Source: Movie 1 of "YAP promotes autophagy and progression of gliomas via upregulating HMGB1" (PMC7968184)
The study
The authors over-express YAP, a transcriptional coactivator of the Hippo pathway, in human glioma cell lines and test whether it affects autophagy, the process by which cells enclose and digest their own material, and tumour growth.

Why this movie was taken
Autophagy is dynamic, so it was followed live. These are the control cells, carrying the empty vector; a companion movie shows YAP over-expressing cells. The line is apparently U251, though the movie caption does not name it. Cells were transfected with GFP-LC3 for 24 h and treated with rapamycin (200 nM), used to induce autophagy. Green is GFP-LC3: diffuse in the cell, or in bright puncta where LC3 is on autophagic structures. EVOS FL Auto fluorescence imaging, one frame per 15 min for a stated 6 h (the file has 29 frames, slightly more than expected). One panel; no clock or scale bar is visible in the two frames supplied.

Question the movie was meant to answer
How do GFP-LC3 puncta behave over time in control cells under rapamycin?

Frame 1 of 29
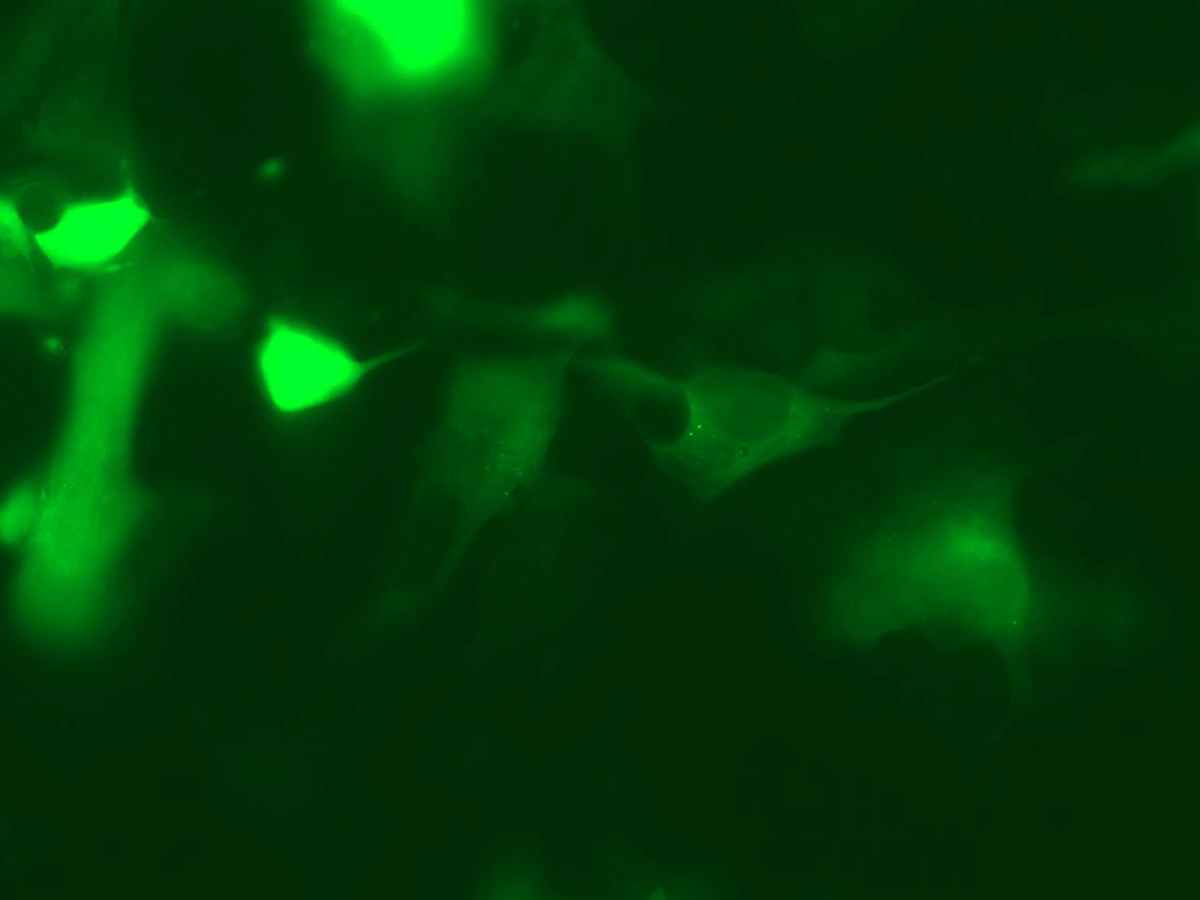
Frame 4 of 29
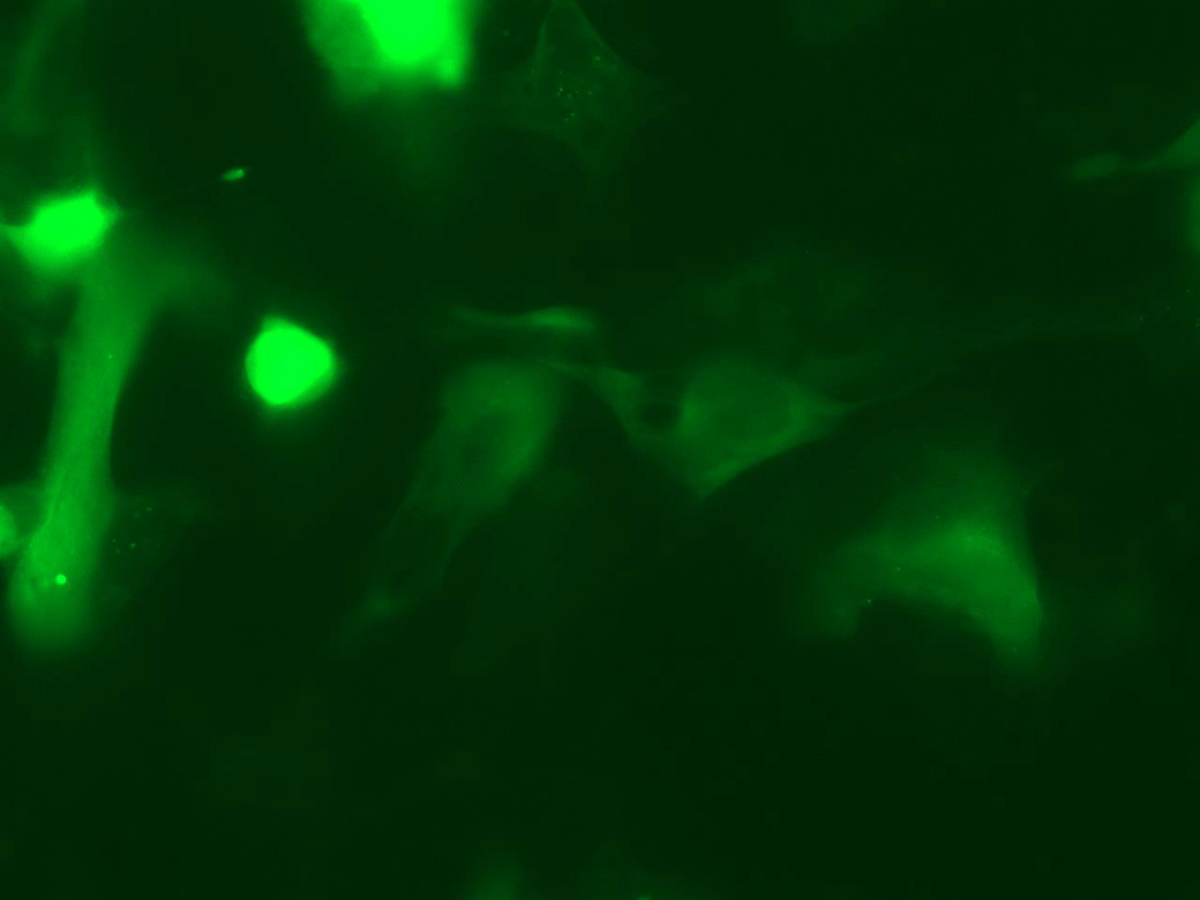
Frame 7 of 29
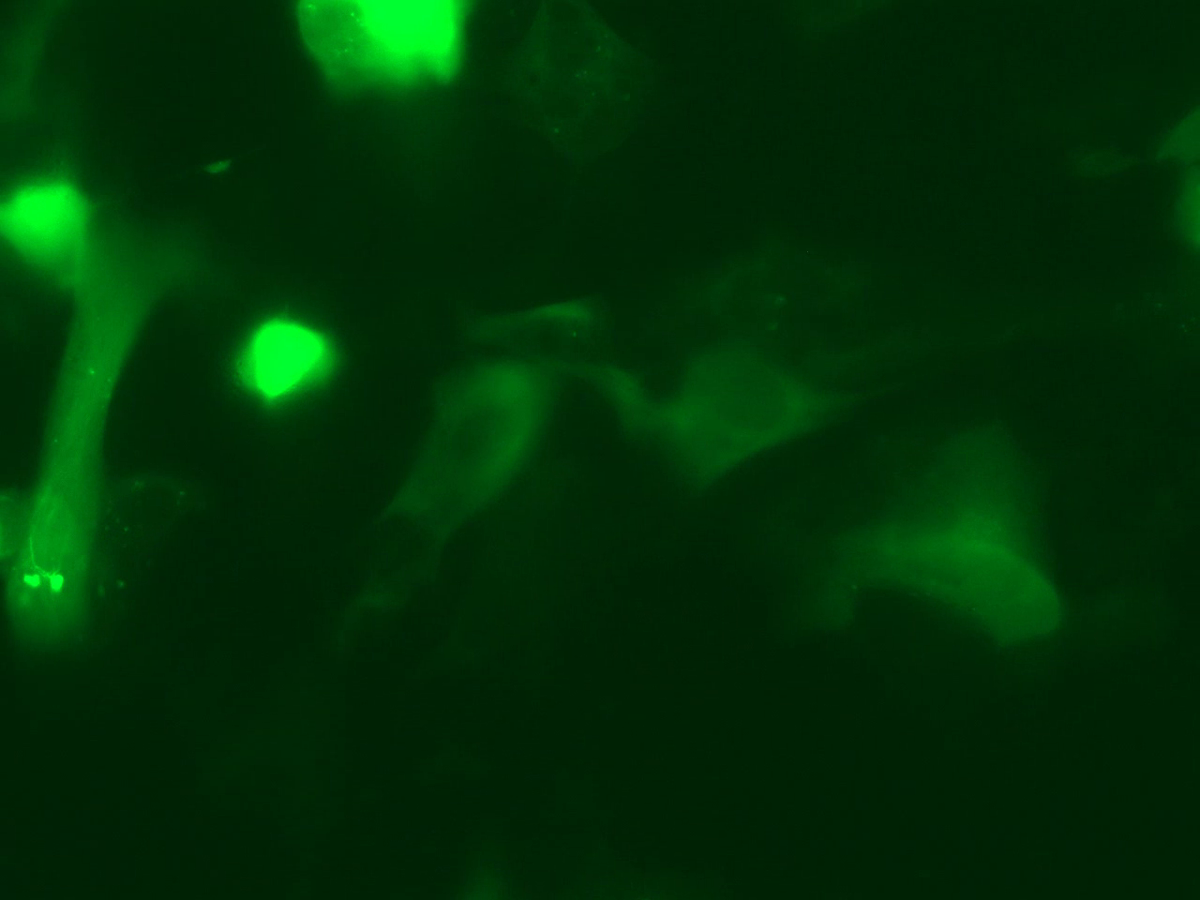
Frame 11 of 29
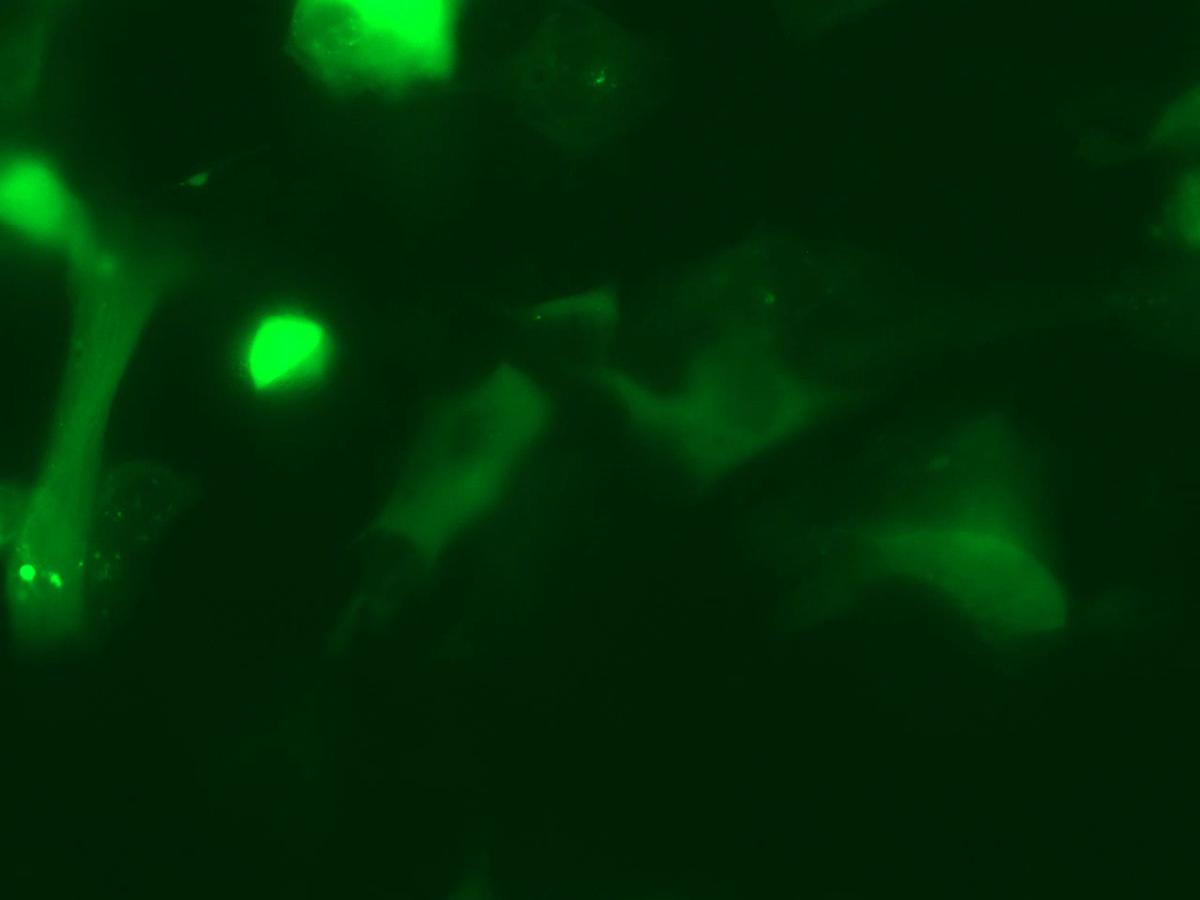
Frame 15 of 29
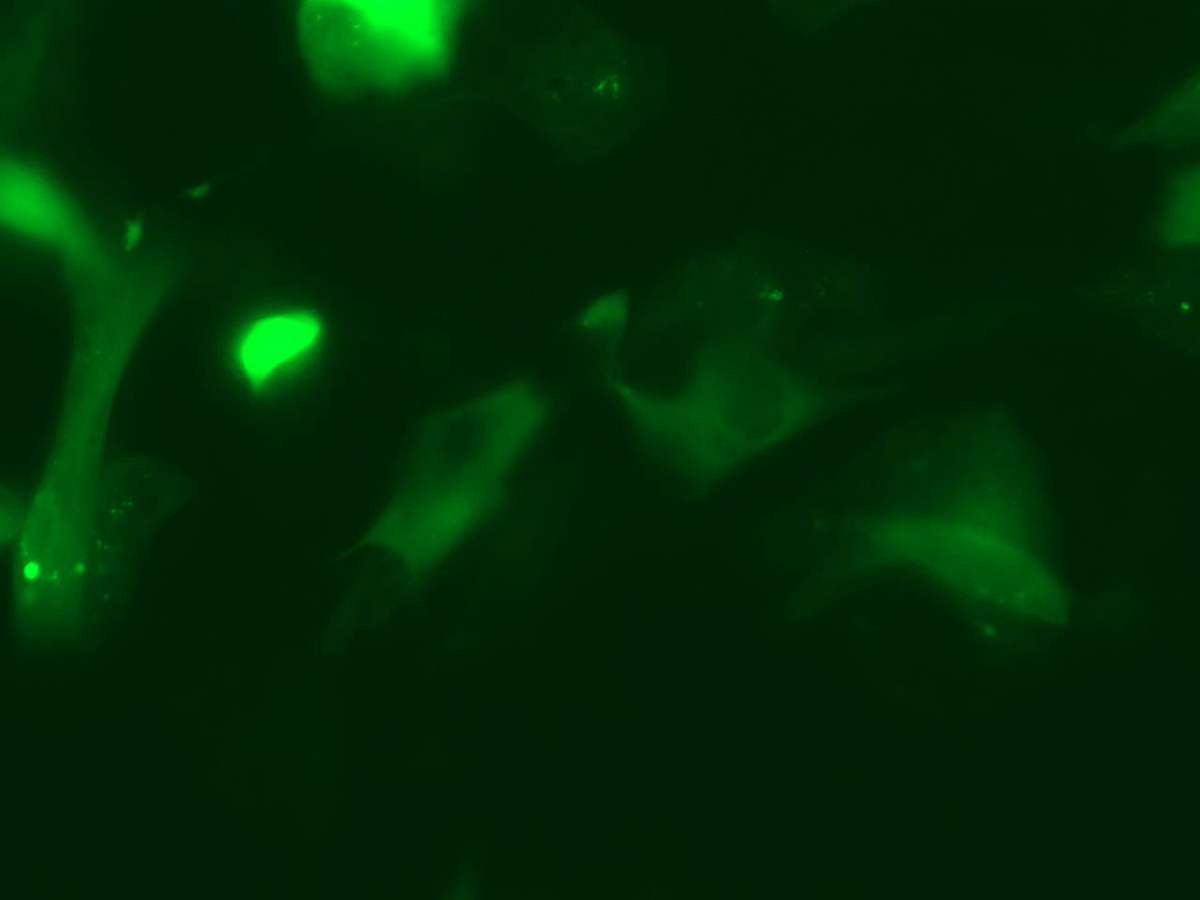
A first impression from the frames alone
The spindle reverses direction: it drifts slowly toward one cell, merges with a piece from it, then runs to the other and decelerates. Frames: during about frames 1 to 13 the spindle drifts slowly toward the side of the bright process. A piece leaves the tip of that process at frames 13 to 14 and joins it by frame 18. The spindle then moves the opposite way, fastest between frames 22 and 24, with progressively smaller steps until it nearly stops beside the dim cell (frames 26 to 29). The earlier notes described the run but not the reversal. Inference: the strand may have been under tension from both ends, and detachment of the process tip let the dim cell reel it in. The delay of about two hours before the fast run argues against simple elastic recoil and leaves room for motor-driven transport along a tunnelling-nanotube-like link, or sudden loss of an adhesion.

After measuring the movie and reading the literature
Blob on a cell thread reverses direction
In one event, a small swelling on a thin thread between two glioma cells moved toward one cell, stalled, fused with a second blob coming from that cell's outline, and then ran to the other cell, probably because the thread lost its far hold and retracted, although this cause was not tested.

What cannot be settled comes first. The cause needs cutting, inhibitors, membrane and DNA dyes and faster imaging; none is available, and the reversal is a single event (1 spindle in 1 movie, none in the other).

What is seen: between a bright process at the left and a dim cell at the top, a faint thread carries a small bright spindle. After drift correction (10-14 px in x) it moves 72 px toward the bright cell, mostly before frame 9, then stalls. A second body appears inside the bright process's outline, separates at frames 13-14, follows the kinked thread and joins the spindle at frame 18. The joined body heads for the dim cell at 12-22 px per frame, jumps 68 and 116 px, then slows to 39, 17 and 5-10 px. The area roughly doubles, but the integrated signal is not conserved, so membrane fusion is likely rather than proved.

The most likely reading is ordinary: a stretched process lost its far hold and retracted (about 65%). The thread led to the second body before it left, a short tail follows during the run, and no continuous thread stays on the old path. Evidence against is real. Bead-to-spindle gaps change at frames 9-11 and 22-24; faint spots persist behind at frames 24-25; the thread's middle is too dim to trace; and the left cell's edge matches the early drift in trend but only weakly in steps (r=0.42). Transport of a bulge along a standing nanotube stays possible (about 18%), as does a crawling fragment (about 10%). Which cell owns the process is not known.

The two-hour delay is not good evidence against recoil: the second body moved from frames 9-10 onward with no long pause. But the late jump needs a second release. The clock is also doubtful. Fig. 2b labels frames like 15-16 as 2.0 h and 27 as 3.0 h, and its 4.0 h panel lies beyond the movie's last position, which suggests 7-8 min per frame unless the labels are wrong.

Movie 2 holds one related event, a bead running one way into a cell as its thread disappears; its other threads were not counted.

The paper does not discuss any of this. Glioblastoma threads that stretch, break and rarely carry bulges are published (PMC10931022). What remains is one well-tracked reversal with a joining piece: a new case of a known kind.

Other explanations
(a) Transport of a bulge along a standing nanotube by motors or flow: about 18%. For: two bodies use one path, bead-spindle gaps change, static feature near x=265, faint spots behind. Against: no continuous thread left on the old path, tail following the body.
(b) Free small cell or anucleate fragment crawling: about 10%. For: fine points at both ends. Against: about 12 x 4 um, by eye smaller than neighbouring nuclei; ends joined to a cell thread. No DNA or membrane dye, so the first reader's second refutation test is not available.
(c) Process owned by the bright cell or an unlabelled cell: same mechanics; owner untested.
(d) Stage drift, focus or encoding: under 3%. This is the first reader's first refutation test; it was run and the early drift survived (72 px left after correction). Correction used cell texture, as no fixed debris was found.
(e) Fluid flow carrying debris: about 4%. Path follows the thread; flow was not measured.
'Delay of two hours argues against recoil' is not supported: the second body moved from f9-10 and the fused body at 12-22 px per frame to f22, and by the figure's labels f14-22 is nearer 1 h. The late jump does remain unexplained by recoil from the f13-14 detachment alone; a second release must be assumed.

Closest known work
Nearest, opened in passages: PMC10931022. Living U87/LN229 glioblastoma cells over 6 h; threads form when cells part or pull an arm back, act as sticky threads stretched to breaking, and rarely carry a moving bulge (3 of 426 in U87, 1 of 197 in LN229). Same: glioma threads, moving bulges, breakage. Left as new: one reversal with joining of a second body and a fast run with slowing, not found in the passages read; its videos were not viewed.
PMC3522597 (passages): tail retraction in Du145 cells; no joining bulbs.
PMC6888727 (passages): cytonemes with bulbous tips and glioblastoma microtubes; no reversal in what I read.
Not opened, openings only: PMC9950420 and PMC11900186 (swellings on retraction fibres under tension), PMC6334941 (theory of bodies moving in membrane tubes).

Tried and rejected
Whole-frame phase correlation scattered between regions; replaced by the tile median. Left-cell edge as driver of the early drift: position r=0.98 but step r=0.42, so not claimed. Integrated intensity as proof of fusion: not conserved, rejected. Kymograph on a fixed path shows convergence and stall but misses the spindle in f20-22. Exponential fit of slowing and a comparison of strand length ahead and behind were asked for and not made: about five points, and a strand too faint. Dim-cell centroid shifts only about 5-10 px with a noisy mask, so migration of that cell does not account for the run. Literature searches on recoil, axon retraction and tumour microtubes gave no direct match.

